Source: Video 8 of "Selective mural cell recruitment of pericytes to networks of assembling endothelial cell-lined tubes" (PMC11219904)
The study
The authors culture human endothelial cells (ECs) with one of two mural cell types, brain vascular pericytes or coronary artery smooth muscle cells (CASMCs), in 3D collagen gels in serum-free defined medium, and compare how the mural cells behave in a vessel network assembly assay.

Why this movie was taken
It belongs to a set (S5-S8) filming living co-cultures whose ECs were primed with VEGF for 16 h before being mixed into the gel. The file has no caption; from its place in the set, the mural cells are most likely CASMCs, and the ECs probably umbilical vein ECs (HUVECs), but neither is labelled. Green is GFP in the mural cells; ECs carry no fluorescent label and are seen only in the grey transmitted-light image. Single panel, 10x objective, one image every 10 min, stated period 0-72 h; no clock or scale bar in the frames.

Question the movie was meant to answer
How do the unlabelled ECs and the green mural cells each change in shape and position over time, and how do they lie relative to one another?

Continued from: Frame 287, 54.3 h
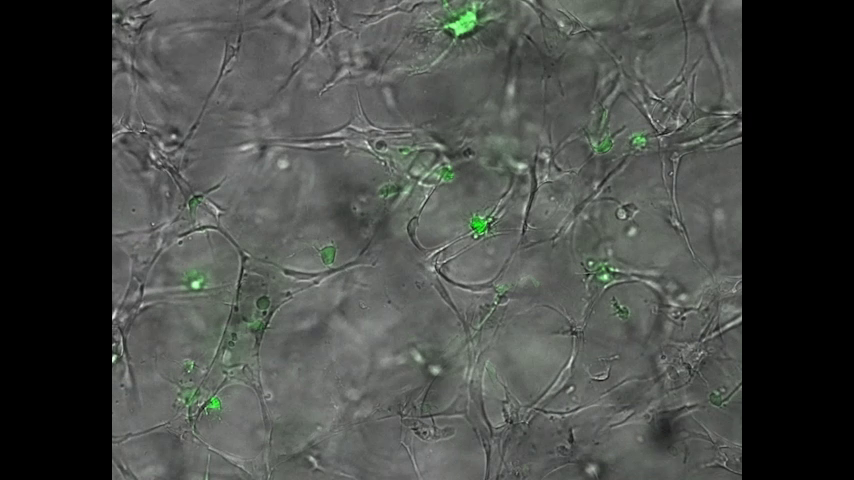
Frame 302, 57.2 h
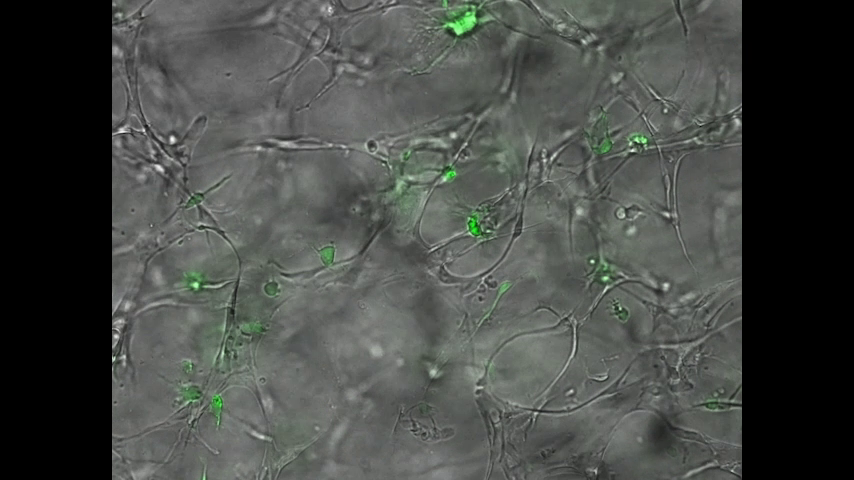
The ECs give up their central trunk and close a loop beside it. The trunk's upper arm lets go of the central junction by about 55.3 h and withdraws downward. Dark, granular bodies collect where it parted, so death of an EC there may have helped break the link. From about 55.9 h the right-hand node extends a branch that thickens and, by 57.2 h, curves down to the trunk's lower remnant. At left, the smooth cord braced at 54.3 h has parted from its loop by about 56.6 h, and the upper-left sprout shortens to a blunt finger. Two anchors therefore do not guarantee stability, contrary to my last suggestion; unequal pull or weak junctions probably decide.

The hub-adjacent mural cell becomes a smooth, tapered spindle and keeps that shape as the EC trunk withdraws, so collagen, perhaps along an opened track, probably anchors it. Mural cells at lower left and far right also elongate, the latter along an EC strand. The beaded cell becomes a crescent around a rounded, unlabelled body, either a neighbour or its own vacuole. None clearly coats a cord.

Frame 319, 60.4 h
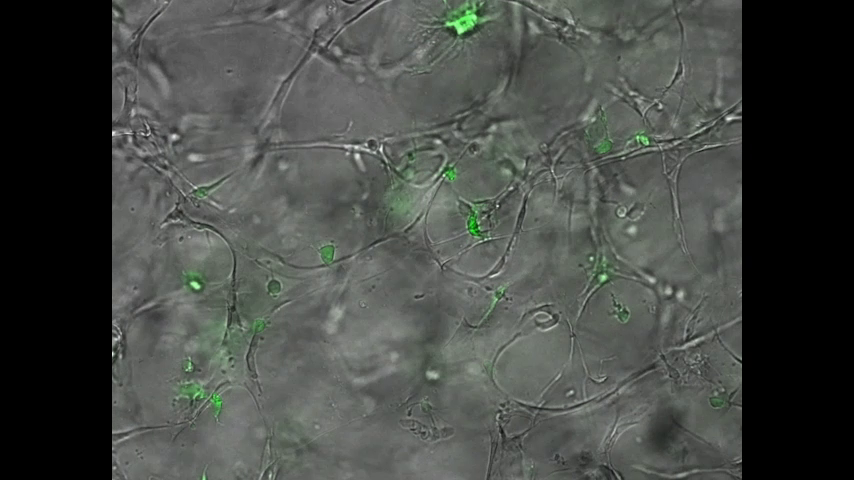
The ECs resolve frayed ends into long two-ended cords while reopening the loop they had just closed. Left of the large mural cell, forked EC tips gather into a single cord that lengthens downward, mostly after 59.3 h, and meets the upper cord by 60.4 h. The strand beneath the shield-shaped GFP-positive cell becomes continuous with the central cord. By contrast, the arm closing the lower-right loop lets go of its node between about 59.1 and 59.7 h and by 60.4 h has recoiled into a tight curl, which suggests it was under tension and its junction failed. At upper left, the link below the spindle-shaped mural cell parts, rejoins by 58.9 h and parts again, leaving a ragged tip.

The far-right mural cell rounds up, so its alignment with ECs was reversible. The fringed cell at left stays put as its EC strand thins away, and the large cell loses most of its long process but keeps its radial spikes. None visibly coats a cord.

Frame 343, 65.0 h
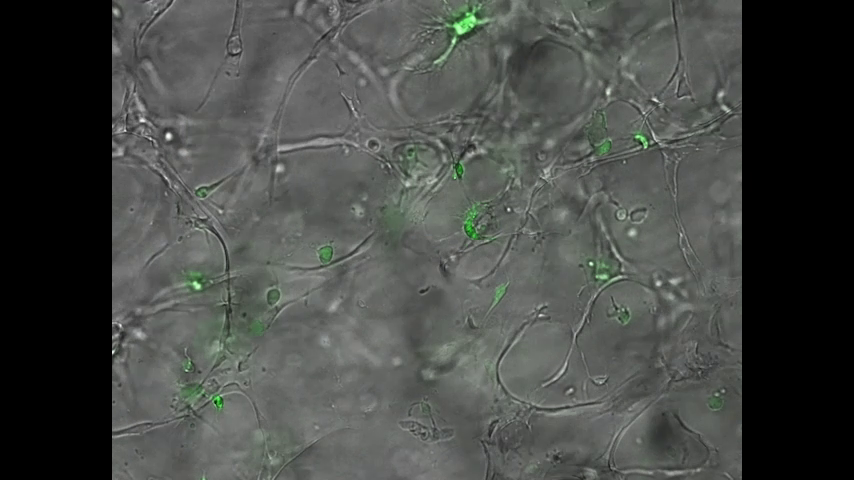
The ECs are still swapping partners late in the culture. The curled arm at lower right uncurls and recloses its ring by about 61.7-62.5 h, then parts again by about 64 h, leaving a forked tip at 65.0 h. The recoiled cell therefore remained motile, but its junction failed a second time. The strand beneath the shield-shaped GFP-positive cell loses its central-cord link by about 61.9 h, arches toward the ring of cells above, then withdraws to a free, tapered end by 65.0 h. The central loop loses its left limb. At left, the descending cord regains continuity with the upper cord. From about 63.5 h an EC enters from above, a long process leading its rounded, clear-centred body, consistent with active migration. Changing traction and adhesion probably drive these exchanges.

The shield-shaped cell stays put as its EC strand shifts, suggesting independent anchorage to collagen. The large mural cell regrows a thick process, while the hub-adjacent spindle shortens. The beaded cell remains a spiky crescent around its unlabelled interior. These mural cells change shape locally, without visible recruitment or coating.

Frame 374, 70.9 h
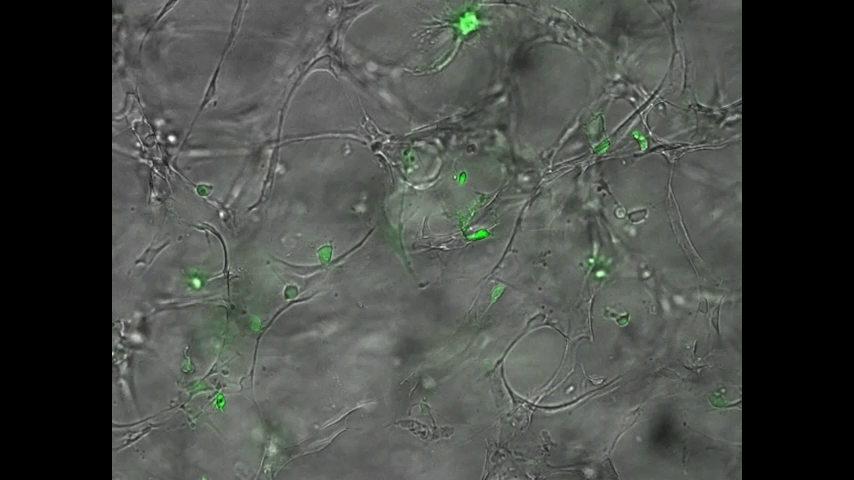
Near the end of filming, the ECs are still remodelling, and the arm at lower right recloses its loop once more. A strand from the right-hand node meets it by 65.9-66.9 h, and the ring remains in place through 70.9 h, so this junction holds better than the earlier ones. The EC entering from above stretches into a long spindle and reaches the left cord by 70.9 h, consistent with active invasion. That cord meanwhile breaks and its upper cells bunch together, probably by contraction, while a forked spur joins the upper cord to the junction above.

ECs also gather beneath the beaded mural cell. Its crescent opens into a tapered foot along their strands by about 66.9 h. From about 69.3 h the foot brightens and shortens into a compact body while the upper arm breaks into GFP-positive granules, so the cell may be shifting its mass onto the EC strands or partly fragmenting. A round mural cell shifts sideways with a forming EC strand, probably carried. The cell formerly stalked beneath the upper cord stays put as its EC strand disappears. After three days ECs still do most of the moving, and no mural cell visibly coats a tube.

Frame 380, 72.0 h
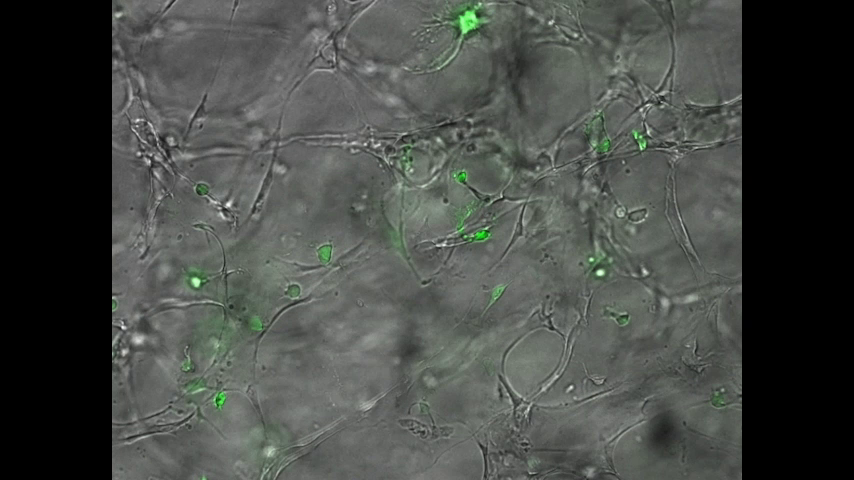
The ECs are still migrating and trading links as filming ends, so the network has not settled into a fixed form. The EC that entered from above moves its body down behind its leading process toward the left cord, with the process shortening as the body advances, which supports active migration. At the bottom, a paired-margin strand lengthens up and to the right, while the cord running to the central ring broadens. At lower right the reclosed ring narrows but holds as its free tail thins, perhaps because tension is now carried by the ring itself.

Above the beaded mural cell, ECs form a branched node whose process thickens from 71.4 h and renews an earlier link to the small GFP-positive cell, whose body rounds but barely moves. The shield-shaped cell also stays put as the strand beneath it fades, and the large cell keeps its process and spikes. Over 72 h, then, ECs elongate, join and rearrange, while the mural cells, probably CASMCs, mostly remain compact and local. They contact ECs, and a few align with them, without visible coating, though 10x transmitted light could miss thin wrapping.

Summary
Single ECs in collagen built a network by protruding, touching neighbours and thickening those contacts into cords. Isolated cells at 0 h had formed the first branched cord by 7.4 h, and longer cords joined local groups by 13.5 h. Loss and gain ran together from early on: the first central link vanished and returned at 9-11 h, the central bridge failed at about 16 h and again at 22 h, and three converging parts rebuilt a junction there by 28.1 h. By 44.5 h ECs framed several broad loops, yet links kept breaking, recoiling and re-forming through 72 h. EC traction, junction strength and reuse of opened collagen paths could explain this, but none was measured.

The GFP-positive mural cells, probably CASMCs, mostly held their positions: at 72 h about 65% of the GFP-positive area still lay on or beside a starting position, against 9% expected by chance. The large spread cell narrowed and grew spikes and a long process. A lower-left process lay along an EC strand from about 34 h and stayed extended beyond 50 h, and the hub-adjacent cell became a spindle and moved three to four cell widths. A few round ones shifted with EC strands, probably carried. Paired cord margins suggest lumens without proving them.

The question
The movie answers partly. ECs clearly change from small spiky cells (0 h) to long, multicellular cords (28.1 h) and loops (44.5 and 54.3 h), and are still rearranging at 72.0 h. Most mural cells stay near their starting places while changing shape locally; the large spread cell and the shield-shaped cell show this across 28.1-72.0 h. They lie between, beside or at the ends of EC cords, and contact arises mainly because ECs move to them. Alignment is limited to a few cells, and no coating is visible. Companion film S7 looks alike (75% of GFP-positive area near the start at 72 h), whereas in S5 and S6, presumably pericytes, GFP-positive cells elongate along EC cords and their positions by 72 h match the start little better than chance. This fits the CASMC reading, but the films carry no labels. Thin wrapping, lumens and out-of-plane contacts cannot be judged at 10x.

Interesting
1. EC links break and later re-form at similar sites. The link between the lower-left and central cords parts near 37 h, returns by 38 h, broadens by 41 h and parts again by 42 h; the lower-right ring closes three times. ECs may reuse opened collagen tunnels, and in related cultures ECs can move through existing tunnels without further MT1-MMP activity (PMC9441561). Breakage and return are clear; reuse is a guess. Test with labelled collagen, and block MT1-MMP after the first link forms.

2. The shield-shaped cell stays put as EC strands leave, and the large cell protrudes without travelling. The hub-adjacent cell is the exception: it slides along an EC strand, more than half of its movement falling between 39 and 51 h, then stays when the ECs withdraw. Collagen adhesion may outweigh EC recruitment signals, or these cells may respond weakly to them. Confidence in the low mobility is high, in the cause low. Test with integrin blockade, added PDGF-BB, traction imaging and matched pericytes.

3. One mural cell gains GFP-positive beads (37-44 h), forms a crescent around an unlabelled interior (57-65 h), then extends a foot along ECs by about 67 h as its upper arm turns granular. This could be blebbing with recovery, a large vacuole, engulfment of a neighbour or slow fragmentation. Confidence is moderate, as overlap is possible. Test with caspase and membrane reporters, labelled ECs and confocal imaging.

